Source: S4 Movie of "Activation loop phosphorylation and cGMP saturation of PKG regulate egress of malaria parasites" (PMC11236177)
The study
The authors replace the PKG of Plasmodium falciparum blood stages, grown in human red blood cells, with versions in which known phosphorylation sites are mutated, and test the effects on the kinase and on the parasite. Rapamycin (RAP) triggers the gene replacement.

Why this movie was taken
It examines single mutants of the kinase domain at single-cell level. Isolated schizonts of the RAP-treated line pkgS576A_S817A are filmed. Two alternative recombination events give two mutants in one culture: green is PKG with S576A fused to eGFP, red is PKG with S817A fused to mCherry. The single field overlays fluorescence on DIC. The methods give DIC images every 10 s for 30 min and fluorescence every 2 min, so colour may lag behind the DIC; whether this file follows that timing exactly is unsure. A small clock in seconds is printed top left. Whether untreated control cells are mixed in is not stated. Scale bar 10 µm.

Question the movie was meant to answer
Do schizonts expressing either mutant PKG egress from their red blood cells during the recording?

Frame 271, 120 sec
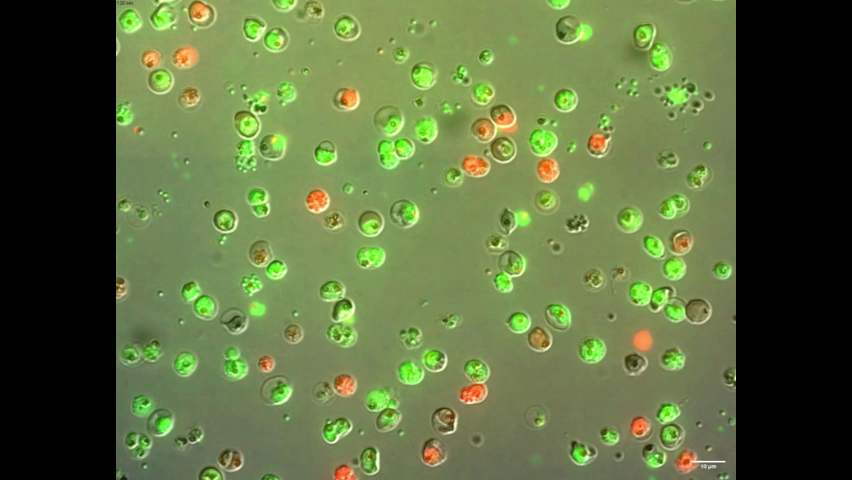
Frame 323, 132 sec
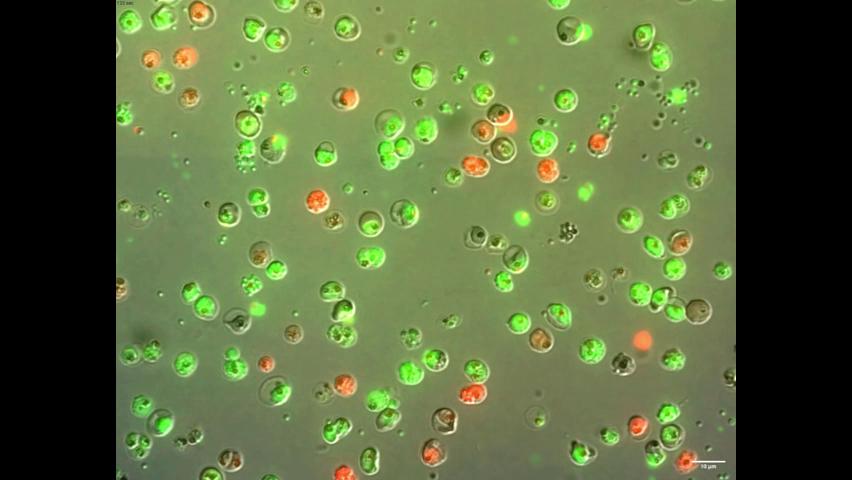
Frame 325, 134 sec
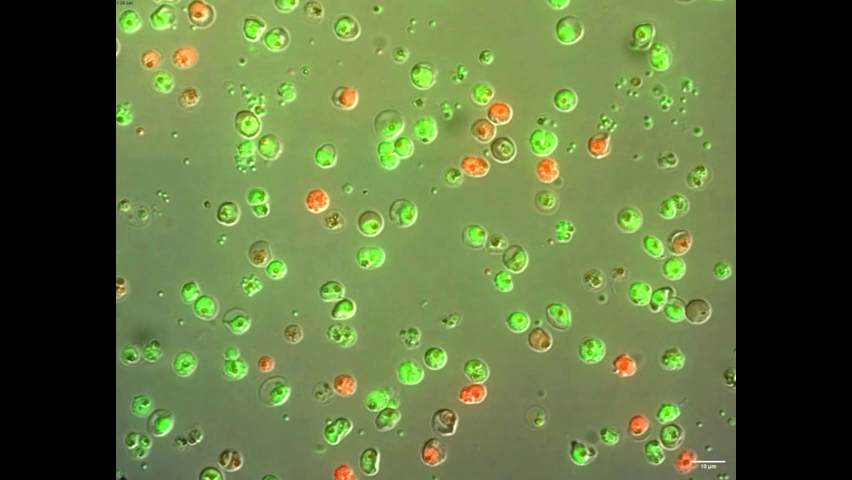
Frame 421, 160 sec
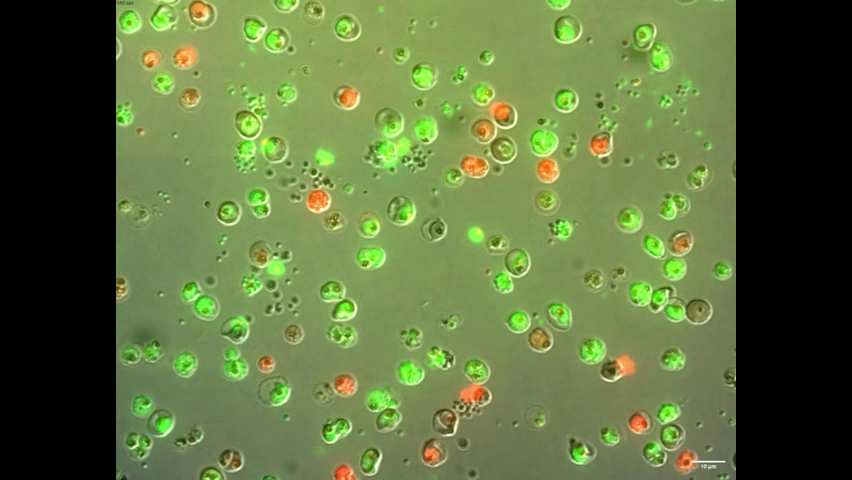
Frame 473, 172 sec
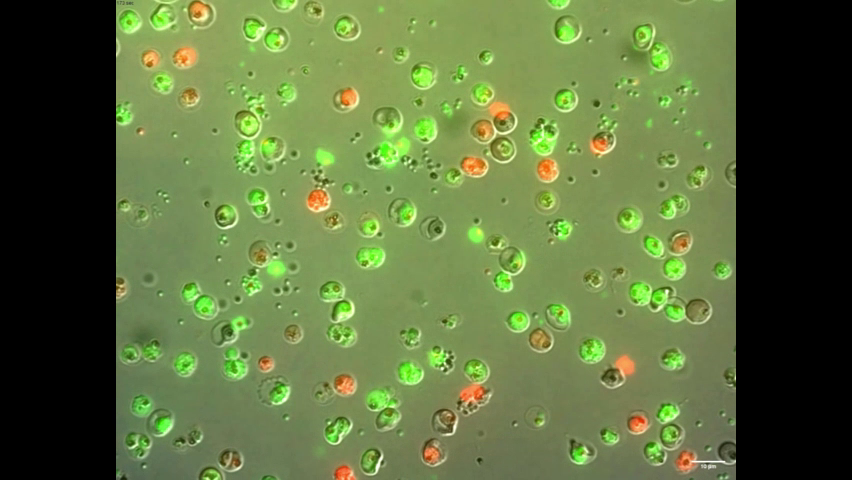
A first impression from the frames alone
Abrupt host-cell leakage without merozoite release. Frames and notes: each cell loses its bright host rim within about one DIC image (clock about 125 and about 140), yet the parasite or daughters stay together to the end, over 100 clock units later. Established: host permeabilisation normally comes just before rupture and dispersal. Inference: the last step, dismantling the host cytoskeleton or separating the daughters, may have failed after an otherwise normal start, or the host cells lysed around dying parasites. If the first is true, this is a partial egress phenotype that a released-or-not score would miss.

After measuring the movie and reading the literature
Two host cells leak around retained parasites
In two cells, the red blood cell suddenly lost its contrast as if it had leaked while the malaria parasite inside stayed put; the likeliest but untested reason is that the host cell burst around a parasite that was not ready to leave.

What cannot be tested comes first: the movie has no permeability dye, vacuole marker, viability dye or identified wild-type cell. It can show that host cells lose contrast and that parasites stay, but not why.

The observation stands in 2 of 2 cells. Each keeps a bright DIC rim, then loses about a third of its contrast within one image: 112 to 76 in the first cell and 126 to 84 in the second, with a further fall and no recovery. A stationary red neighbour is flat. The parasite remains within a faint ghost outline to the last frame. The clock readings are near 117 and 132, not 125 and 140. Rim loss is read as leakage; that is an inference.

Did egress start and fail? In 4 of 4 S576A releases whose onset was cropped, separate merozoites appeared within one or two images. The two leaked cells were large and round, with no separate daughters resolved beforehand. Mutants that leak without host rupture show suddenly visible, mobile merozoites (PMC8167364), which cell 2 does not. Premature host lysis around an unready parasite is therefore the likeliest reading, about 0.6; models place late infected cells near osmotic lysis (PMC2659444).

Several results weaken it. One cell with a compact parasite beside clear host space did release, so appearance is a poor guide to readiness. Cell 1 becomes lobed after leaking. A neighbouring green cell became granular and seems to stay clumped, though it was not measured. Cell 2's eGFP drops 15% across its leak while four intact cells change by -3 to +1%; cell 1 shows no such drop. Most of the fluorescence stays in both, but this does not prove that either parasite was alive.

The same tracker found 0 new events in 5 other movies. That sounds like specificity but is weak: the detector is coarse, four of those movies were subsampled, and only two events exist here. Against specificity, 9 hand-picked ghost-rimmed cells are already present at frame 1, and S1 has one with debris, but how those arose was not filmed.

The paper reports normal egress, shows one success per mutant (S5 Fig) and similar growth (Fig 3D). It does not mention these cells in the passages read. Two cells do not contradict it. What is left as new is two unexplained examples, with no evidence that the mutation is responsible.

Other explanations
1. Partial egress (host leaks, final rupture fails), about 0.15. For: rim lost and parasite retained in 2 of 2; cell 1 becomes lobed; the clumped neighbour near x 390, y 150. Against: in SERA6 or MSA180 loss merozoites become suddenly visible and mobile, not seen in cell 2 and not clearly in cell 1; 4 of 4 cropped S576A releases were rapid; the line grows normally, which would not exclude a rare failure.
2. Parasite sick or dying before lysis, about 0.18. For: 9 hand-picked ghost-rimmed cells at frame 1, many with shrunken parasites; cell 2's eGFP falls 15% across the leak. Against: most eGFP stays in both cells, and no change is seen before the step. Viability untested.
3. Light or chamber damage as sole cause, about 0.06. For: repeated fluorescence exposure. Against: steps are not at the colour updates. No unexposed control.
4. Imaging artefact, under 0.01: the stationary neighbour is unchanged.
Whether S576A matters cannot be tested: 2 events, green cells are the majority, no wild-type cells identified.

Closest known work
Nearest: PMC8167364 (opened): SERA6 or MSA180 loss gives vacuole rupture and host poration without host rupture. Same: leaky host, retained parasites. Differs: visible mobile merozoites, shown with phalloidin, in a knockout.
PMC2659444 (opened): model of premature osmotic lysis of infected red cells. Same: host lysis before the parasite is ready. Differs: theory, no such movie.
PMC5500368 (opened): SERA5 loss gives premature rupture with merozoites transiently retained. Differs: a strong defect in mature schizonts.
PMC10325081 (opened): LCAT loss gives clumped merozoites after egress. Differs: clumps after rupture.
PMC1885441 (opened by keyword): release counts; no matching description found.
PMC3564835: seen in search only.
Left as new: only two unexplained filmed examples in a PKG-S576A culture.

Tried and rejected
Fixed-position contrast-drop maps were rejected as a count: moving cells dominate and the first two missed cell 2. The tracker recovered both cells and several true releases, so it was kept, with classification by eye; a check lost its text and covered only some movies. The claim of no eGFP loss was dropped after recomputing a check: cell 2 falls 15% across its leak. The claim that visible host cytosol marks an unready parasite was weakened because one such cell released. The granular, clumped neighbour (x 390, y 150) was noticed in a check but not followed. Literature searches found only relatives. S7 was not opened (limit of five movies).

